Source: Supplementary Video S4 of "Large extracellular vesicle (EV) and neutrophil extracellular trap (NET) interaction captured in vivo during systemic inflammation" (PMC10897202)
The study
The authors use spinning disk confocal intravital microscopy in anaesthetised C57BL/6J mice, healthy or made endotoxemic by intraperitoneal LPS (1 mg/kg), to study large EVs, the cells they come from and extracellular traps inside blood vessels.

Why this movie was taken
It follows neutrophils and neutrophil-derived EVs over time in liver sinusoids of endotoxemic mice and controls. PE-conjugated anti-Ly6G antibody, injected via the jugular vein, labels neutrophils (PMNs) and neutrophil-derived EVs, both red. In this study Ly6G-positive structures up to 3 µm are counted as EVs and larger ones as aggregates. Yellow arrows, added by the authors, mark example EVs. The file opens with a title card and appears to be a compilation of clips; enlarged fragments are slowed 4 times. Recorded at 20x for about 10-15 min per video; frame interval and hours after LPS are not stated. Scale bar 50 µm.

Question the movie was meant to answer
Do neutrophils in liver sinusoids give off vesicles while being filmed, and if so, from cells of what shape and behaviour, in healthy and endotoxemic mice?

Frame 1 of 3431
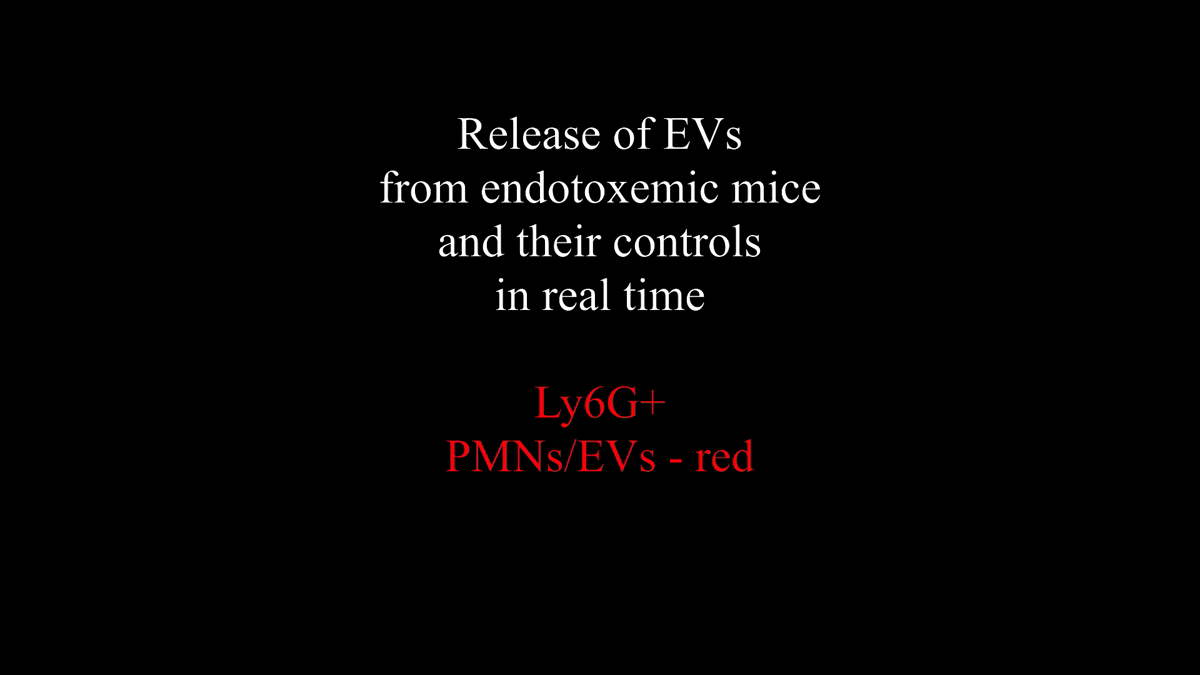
The system is the neutrophil population inside the liver's sinusoids, narrow, slow-flowing capillaries lined by fenestrated endothelium and patrolled by Kupffer cells. From other work, a healthy liver holds relatively few neutrophils, which pass through or pause briefly. LPS acts through TLR4 on Kupffer cells, endothelium and neutrophils themselves. The neutrophils then stiffen and stick, partly through CD44 binding hyaluronan on the sinusoidal wall, and many stay in the vessel and crawl. Such cells can shed large vesicles by outward budding of the plasma membrane, or leave membrane behind when a stretched trailing edge snaps under adhesion and flow.

Ly6G is a GPI-anchored protein on the neutrophil surface, so injected anti-Ly6G should mark both the parent cell and any membrane it sheds. The label alone cannot tell a fresh vesicle from cell debris or an out-of-focus process, so release has to be seen as a fragment separating from an identifiable cell. The movie asks whether that happens, from cells of what shape and behaviour, and whether endotoxemia changes it.

No tissue is visible yet: this frame is a title card naming Ly6G-positive PMNs and EVs in endotoxemic and control mice, so the state of the neutrophils is still unknown.

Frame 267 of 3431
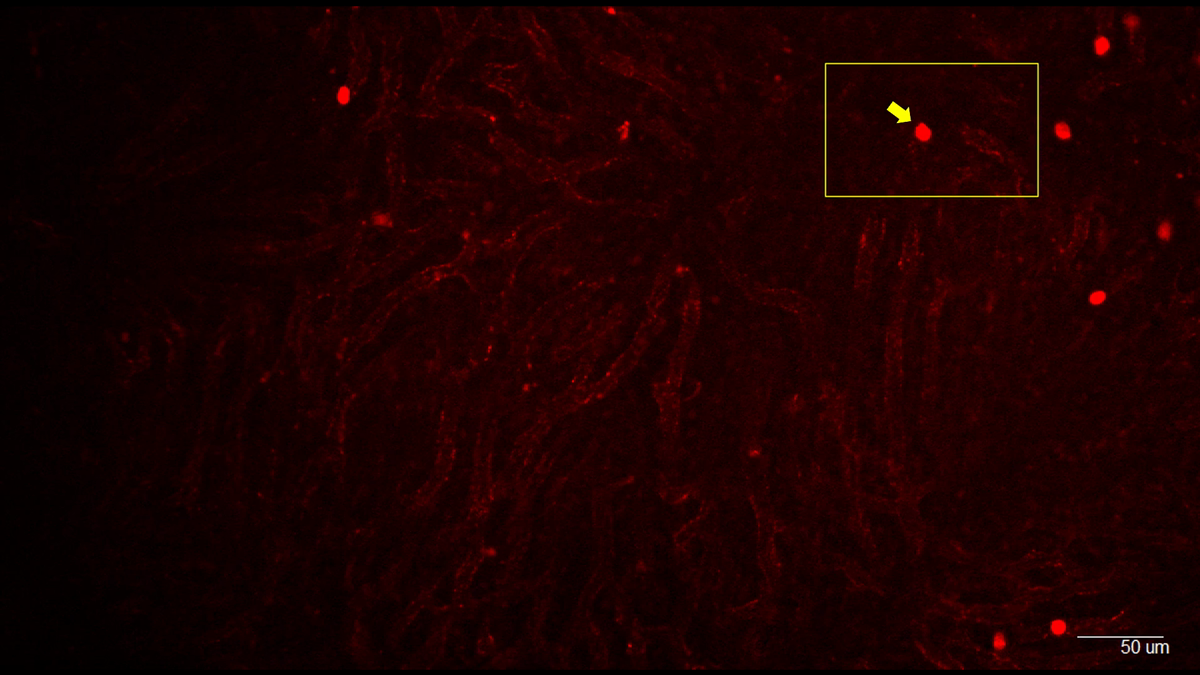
The healthy liver (0 h, before LPS) holds only a sparse set of neutrophils: roughly ten strongly Ly6G-positive cells across a field nearly 700 µm wide. Most are compact and round to oval, about 10 µm across, without long tails, which suggests cells that are not strongly polarised. One still view cannot show whether they are arrested, crawling or passing through.

The arrowed object is about as large as the other neutrophils, well above the 3 µm EV limit, so it is probably a candidate parent cell; no separate vesicle is clear beside it.

Faint, dotted signal lines the branching sinusoids. Some dots could be EVs held on the wall, but sinusoidal endothelium and Kupffer cells also capture antibody through Fc receptors and scavenging, so wall puncta alone are weak evidence for neutrophil EVs. A small irregular clump may be an aggregate or labelled material inside a macrophage. Release has not yet been seen.

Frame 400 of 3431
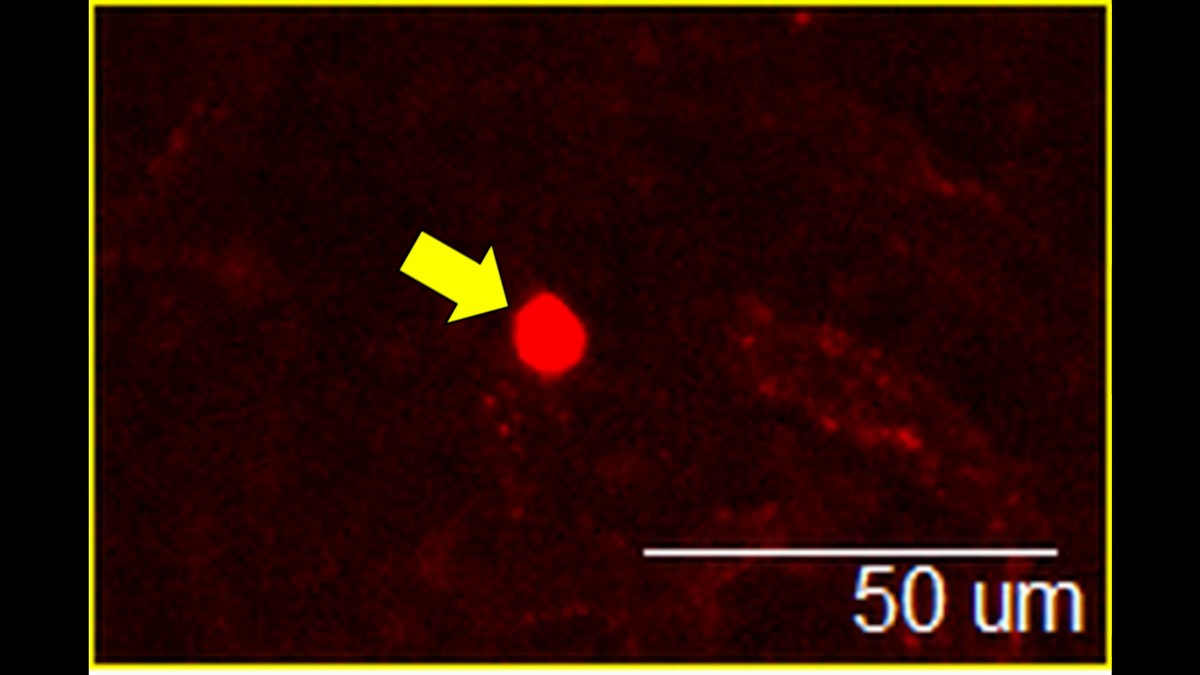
The healthy liver's neutrophils behave as a mixed population. Several compact cells stay within about a cell diameter of where they began, so they are arrested or barely crawling, while other cell-sized Ly6G-positive bodies appear, shift or vanish, including a pair that came together at one side of the field. Transit through the sinusoids probably explains much of this turnover, but the wall signal and some stationary cells also dim, so bleaching or focus drift may contribute.

The arrowed cell makes a short excursion: it shifts about 8 µm, less than its own diameter, then drifts back roughly 5 µm, staying rounded. Faint material appears on the side it left and stays near the starting position, as membrane held by the sinusoidal wall would. At this scale a free vesicle cannot be told from a process still joined to the cell.

The enlargement returns to the start and confirms a neutrophil about 9-10 µm across, with no tail. The micrometre-scale dots already lying near it are EV-sized, but they resemble the wall puncta, so their origin is unproven.

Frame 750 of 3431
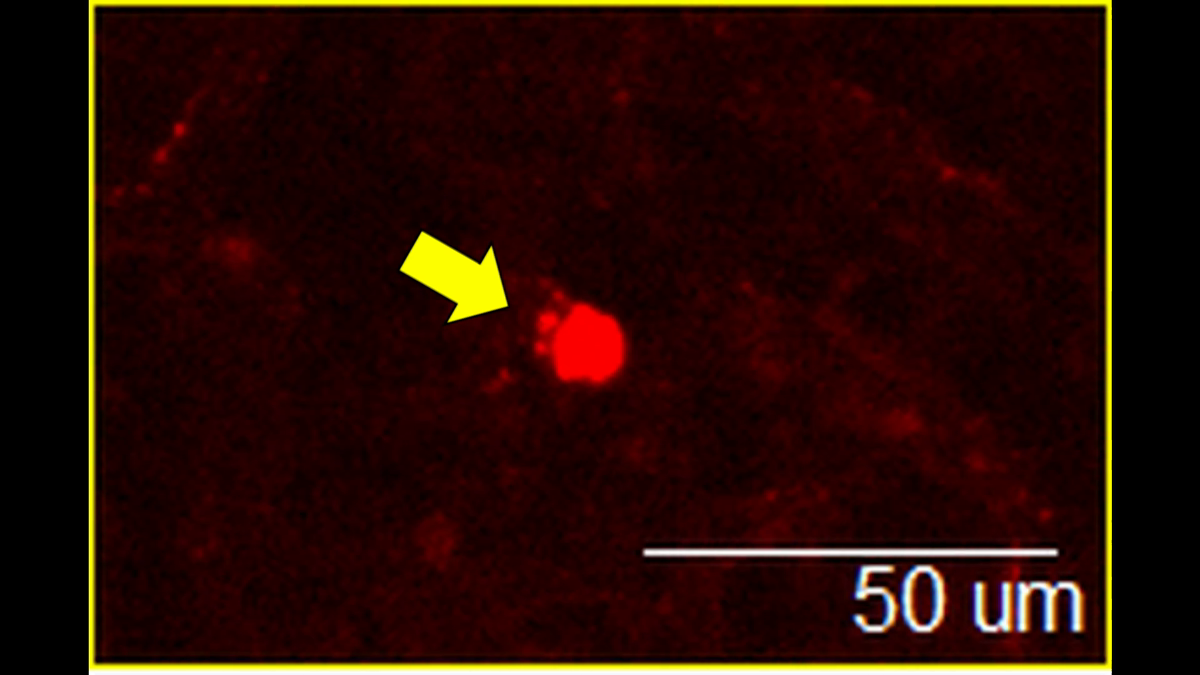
The healthy-liver neutrophil draws Ly6G-positive beads out of its rear, so LPS is not required for this behaviour, but they may never come free. The cell was smooth and round at first. As it moves off, three or four short fingers stay stuck at its trailing side, thin at the base and swell at their tips into beads of about 1-2.5 µm, so EV-sized. By the time the body has shifted 8-9 µm, most beads sit a few micrometres away, while the cell stays rounded with no long tail.

The beads then shift little while the cell slides back 4-5 µm toward them, ending against them, so they are probably anchored to the sinusoidal wall. Thin threads run from the cell to the beads, clearest for the middle one, which stays linked through most of the excursion and merges with the cell outline again. Threads to the outer beads are close to background. This looks like retraction fibres with swollen tips; in other work, neutrophils in mouse liver vessels form such wall-bound vesicles, called migrasomes, on retraction fibres (PMC11473597). Tension in the fibres could help draw the cell back, though active reversal is equally possible. Complete scission is not shown.

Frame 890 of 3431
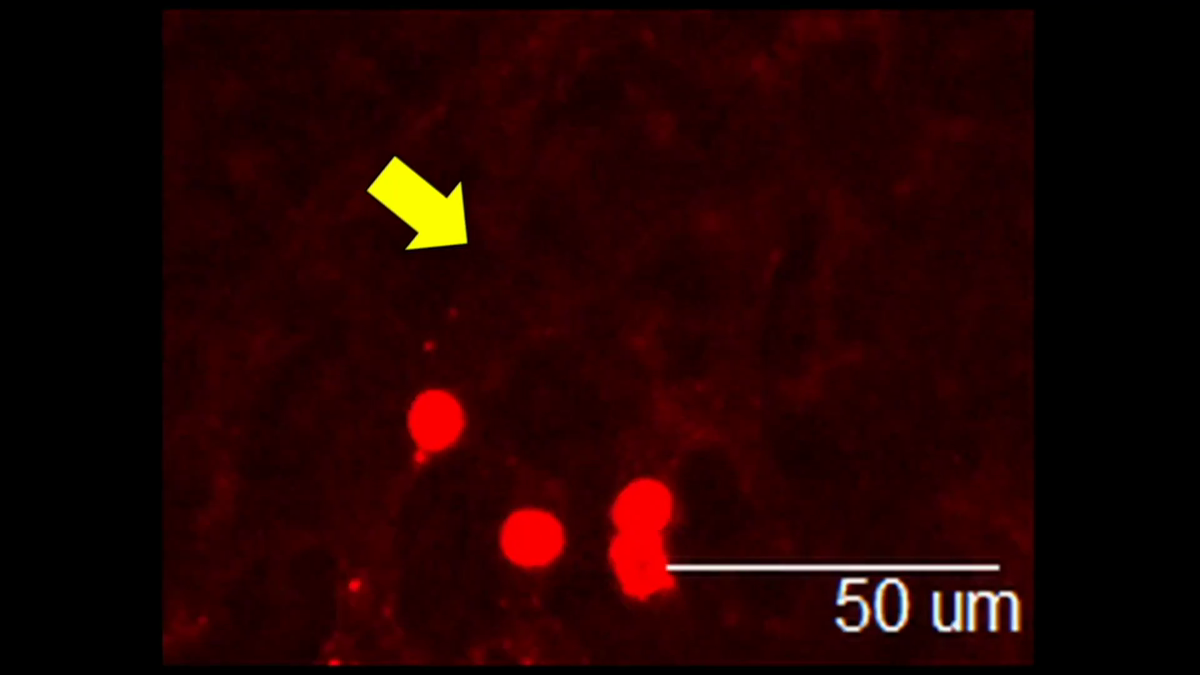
A neutrophil lets go of the sinusoidal wall, travels and leaves an EV-sized bead behind. No new title has appeared since the 0 h one, so this is probably a second healthy field; it holds roughly 15-20 Ly6G-positive cells, mostly round, still sparse. The cell stays nearly fixed at first, then moves about 30 µm and a further 40 µm or so, allowing for slight tissue drift, while a neighbouring cell and a touching pair hold their places. It stays compact, so this is probably loss of adhesion followed by fast crawling or carriage by flow; the unstated frame interval prevents telling these apart.

A bead of about 2 µm that touched the cell's rear stays near the point of departure, and a second dot later lies beside it, where the authors' arrow now points. Membrane held on the wall by a stuck rear is the likely source.

The enlargement returns to the time before departure: the cell is round, about 8-9 µm across, with the bead at the side that becomes its rear. Two separate EV-sized dots already lie roughly ahead, in the direction of travel, so this departure did not shed them.

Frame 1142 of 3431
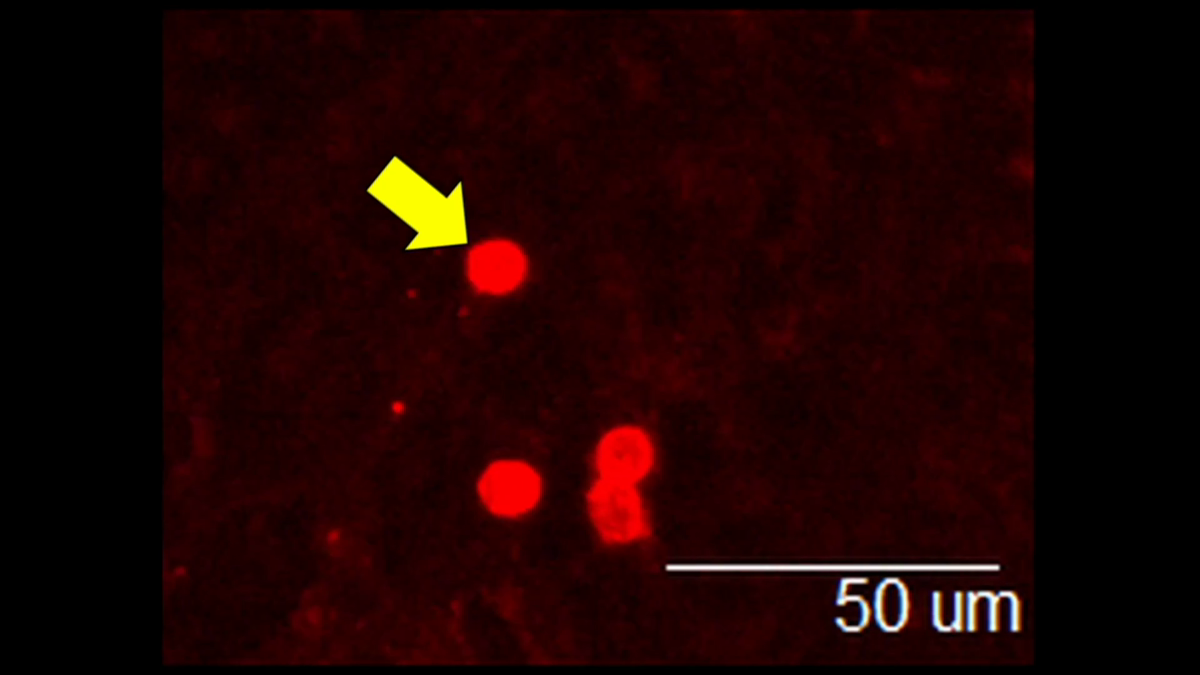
The neutrophil leaves a vesicle-sized piece of Ly6G-positive membrane on the sinusoidal wall, the clearest separation so far. The bead of about 2 µm first touched the cell's rear. The cell body then tapered toward it and a gap of roughly 1-2 µm opened and lasted, suggesting a rear held by adhesion, perhaps through a tether too thin to resolve. Late in the interval the cell accelerates over about 17 µm, most of it in one final step of about 11 µm, and becomes round again, while the bead shifts only with the tissue drift shared by the neighbouring cells.

The bead was therefore anchored and did not follow its probable parent. Likely the adhesive tail tore or pinched off, freeing the cell to crawl quickly or be carried by flow. A wall-bound vesicle the cell merely rested against remains possible.

As the cell speeds up, its rear draws out into a short point with a knob at the end. A fainter dot then trails the cell by a few micrometres on the same line, so it is probably that knob, stretched away or already pulled off as a second remnant.

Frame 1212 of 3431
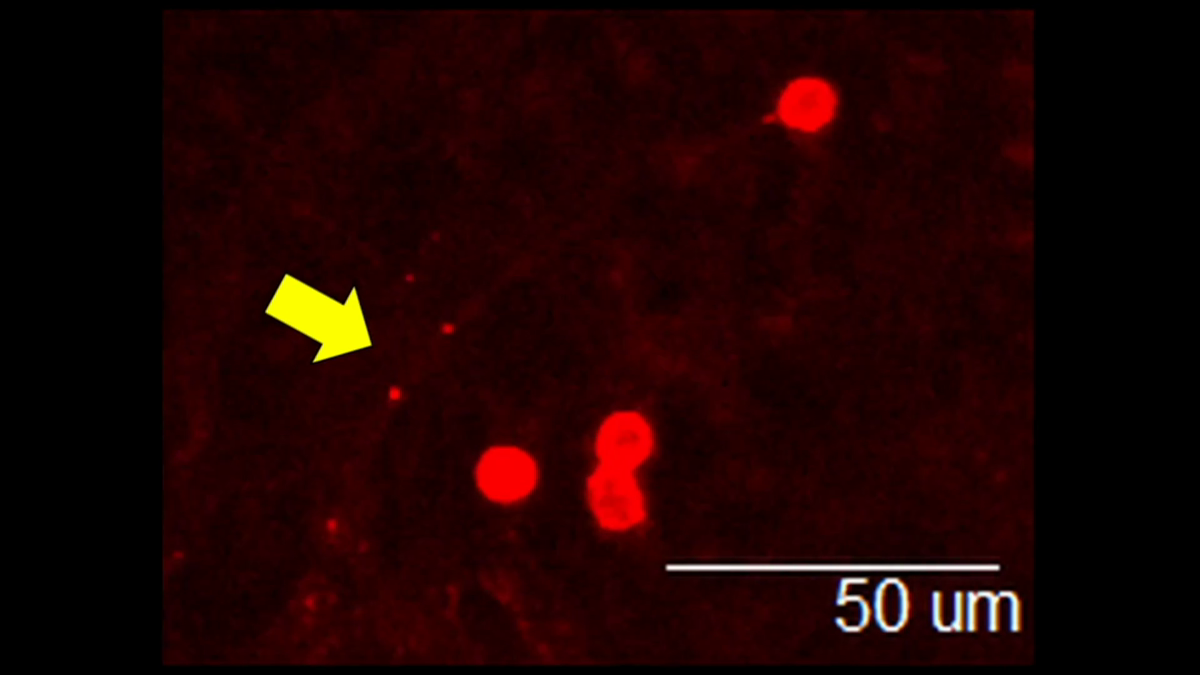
The neutrophil moves away in bursts, leaving EV-sized Ly6G-positive membrane on the sinusoidal wall. It advances about 11 µm, slows to shorter steps, then jumps about 31 µm, ending some 50 µm from where this interval began while its neighbours show only tissue drift. This probably reflects cycles of adhesion, rear release and fast crawling or carriage by flow.

During the slower phase the cell's rear draws into a short point that becomes a small knob facing the path already travelled. The knob travels with the cell through the last jump, so it is a uropod-like tail or attached bud, not a released vesicle.

The first bead stays put, now about 75 µm behind, strengthening the case for detachment. The dot last seen trailing the cell disappears; another then appears about 5 µm closer to the first bead and persists. It could be the same remnant recoiling on a broken tether, or separate membrane entering focus. Faint linear signal runs from it along the cell's path and hints at such a thread, but is near background.

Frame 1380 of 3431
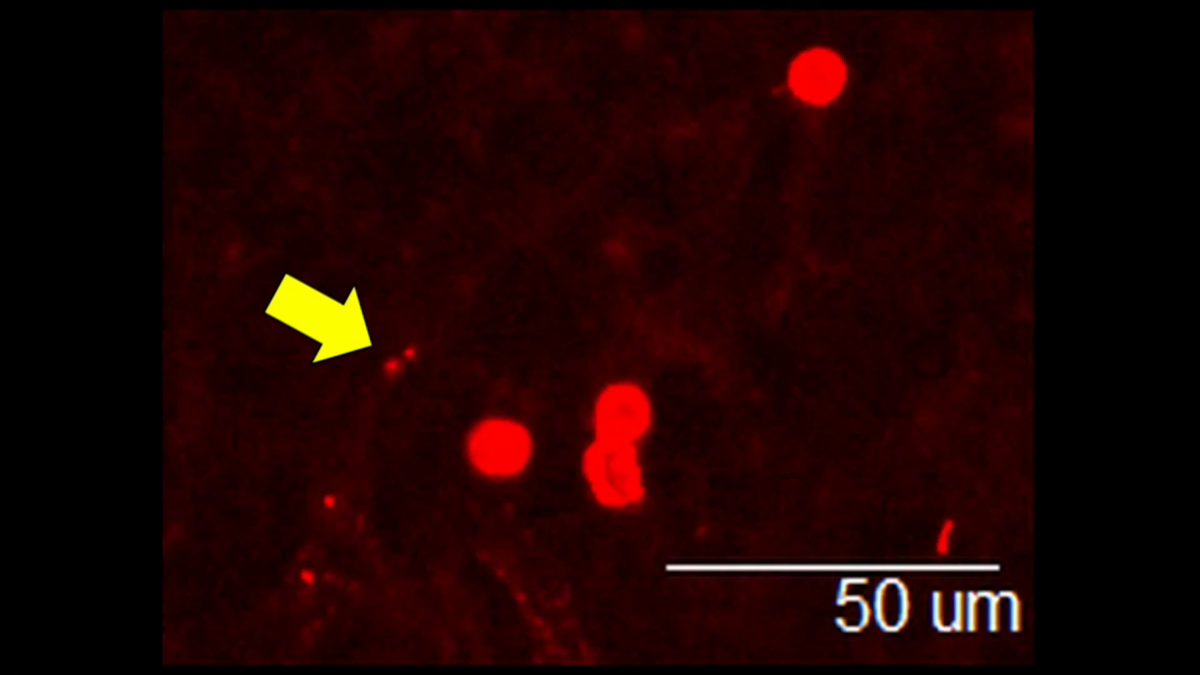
The Ly6G-positive remnants the neutrophil left behind now gather on the sinusoidal wall. A dot that had held its place 12-13 µm ahead of the first bead is next seen only 4-5 µm from it, after a single step of about 8 µm, and the two then stay paired. Together with the earlier backward shift, and coming soon after the cell's long jump, this favours a broken, stretched membrane tether recoiling in steps toward its anchor. The dot keeps a similar brightness, but the step itself is not resolved, so a replacement by other membrane remains possible. The bead shows only tissue drift and lies about 75 µm behind the cell.

The cell itself has stopped, advancing barely 2-3 µm relative to its neighbours, probably because it has re-adhered. Its rear still forms a short point, fainter at the end, but no clear release occurs from it.

A strongly labelled rod about 5 µm long appears farther off and stays, too large to count as an EV. It could be a lodged neutrophil fragment or part of a cell entering focus; no parent is visible.

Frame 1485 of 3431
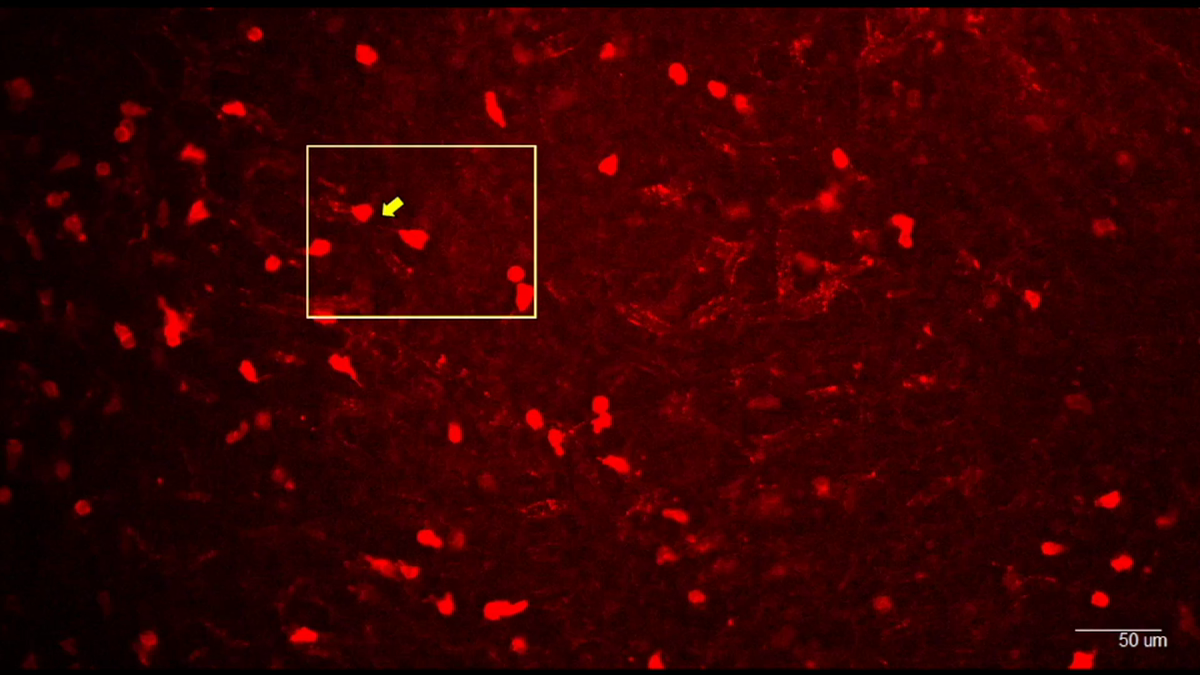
Two hours into endotoxemia, neutrophils have accumulated in the liver sinusoids. Roughly 50-70 Ly6G-positive cells, some out of focus, occupy a field about 700 µm wide, against about 10-20 in the two similar-sized healthy views. Their shape differs too: nearly half are clearly longer than wide, against few at 0 h, many are angular, and at least one draws out into a clear tail, as polarised, adherent neutrophils do. In other work, LPS causes this retention through TLR4 signalling and CD44-hyaluronan adhesion. One still view cannot show whether these cells are crawling or stuck, and longer bodies may be two touching cells.

The arrowed cell is about 12 µm across and slightly pointed; no separate vesicle is resolved beside it, so it is a candidate parent only. Patchy dotted signal lines some sinusoids, but antibody capture by the wall remains as likely as EVs.

The 2 h title comes only after the traveling neutrophil and its remnants, which places that sequence in the healthy, 0 h section.

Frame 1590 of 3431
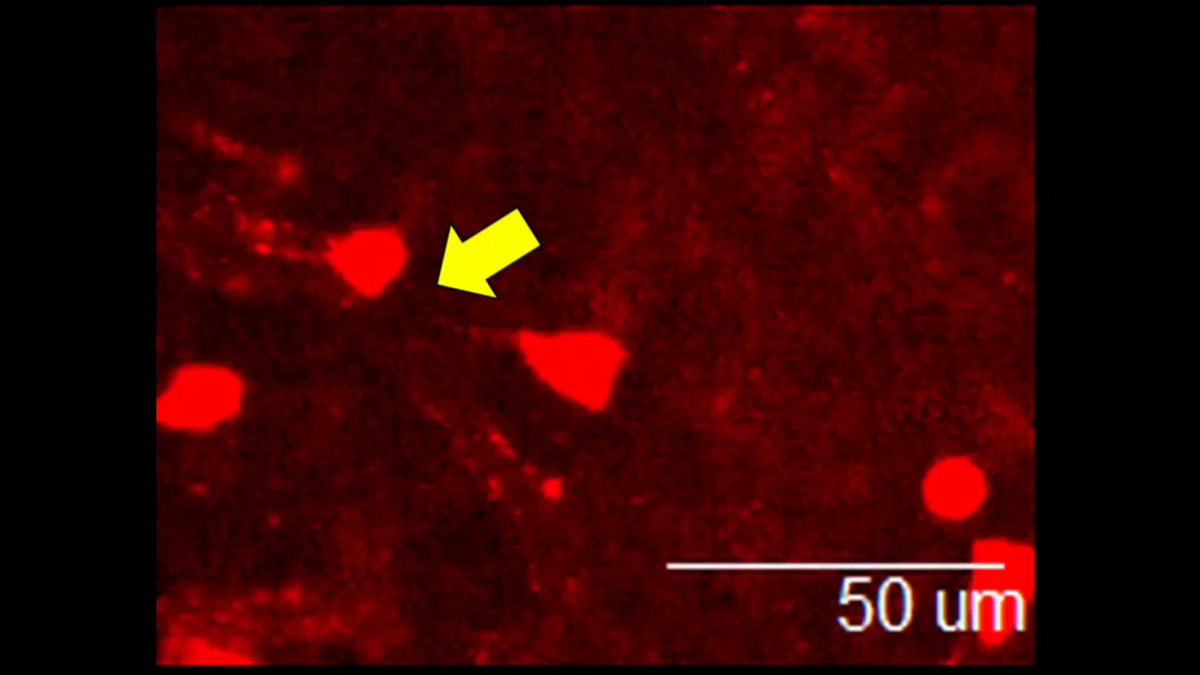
Neutrophils in the endotoxemic liver are not uniformly stuck: many crawl along the sinusoids while others stay arrested. The tapered cell beside the arrowed one advances roughly 50 µm in short, repeated steps of about 4-10 µm, bending and lengthening as it goes, while a neighbour covers about 25 µm. Another probably moves in the opposite direction, which favours crawling over carriage by flow. The arrowed cell stays put. Actin-driven crawling on an adhesive wall is the likely mechanism, in contrast to the halting jumps of the traveling 0 h cell.

Soon after the start, as the tapered cell moves off, an EV-sized dot appears at the arrow's tip beside the arrested cell and stays there. The arrow therefore probably marks this dot rather than the cell I called the candidate parent; its source is not resolved at this scale.

The enlargement returns to the start, before the dot is present. The tapered cell's point faces away from its later path, so it is a rear, uropod-like end. A faint strand reaches about 10 µm behind it toward the arrow's tip, perhaps a retraction fibre. Beaded signal that abuts the arrested cell, and a dot near 3 µm lying apart, were already there.

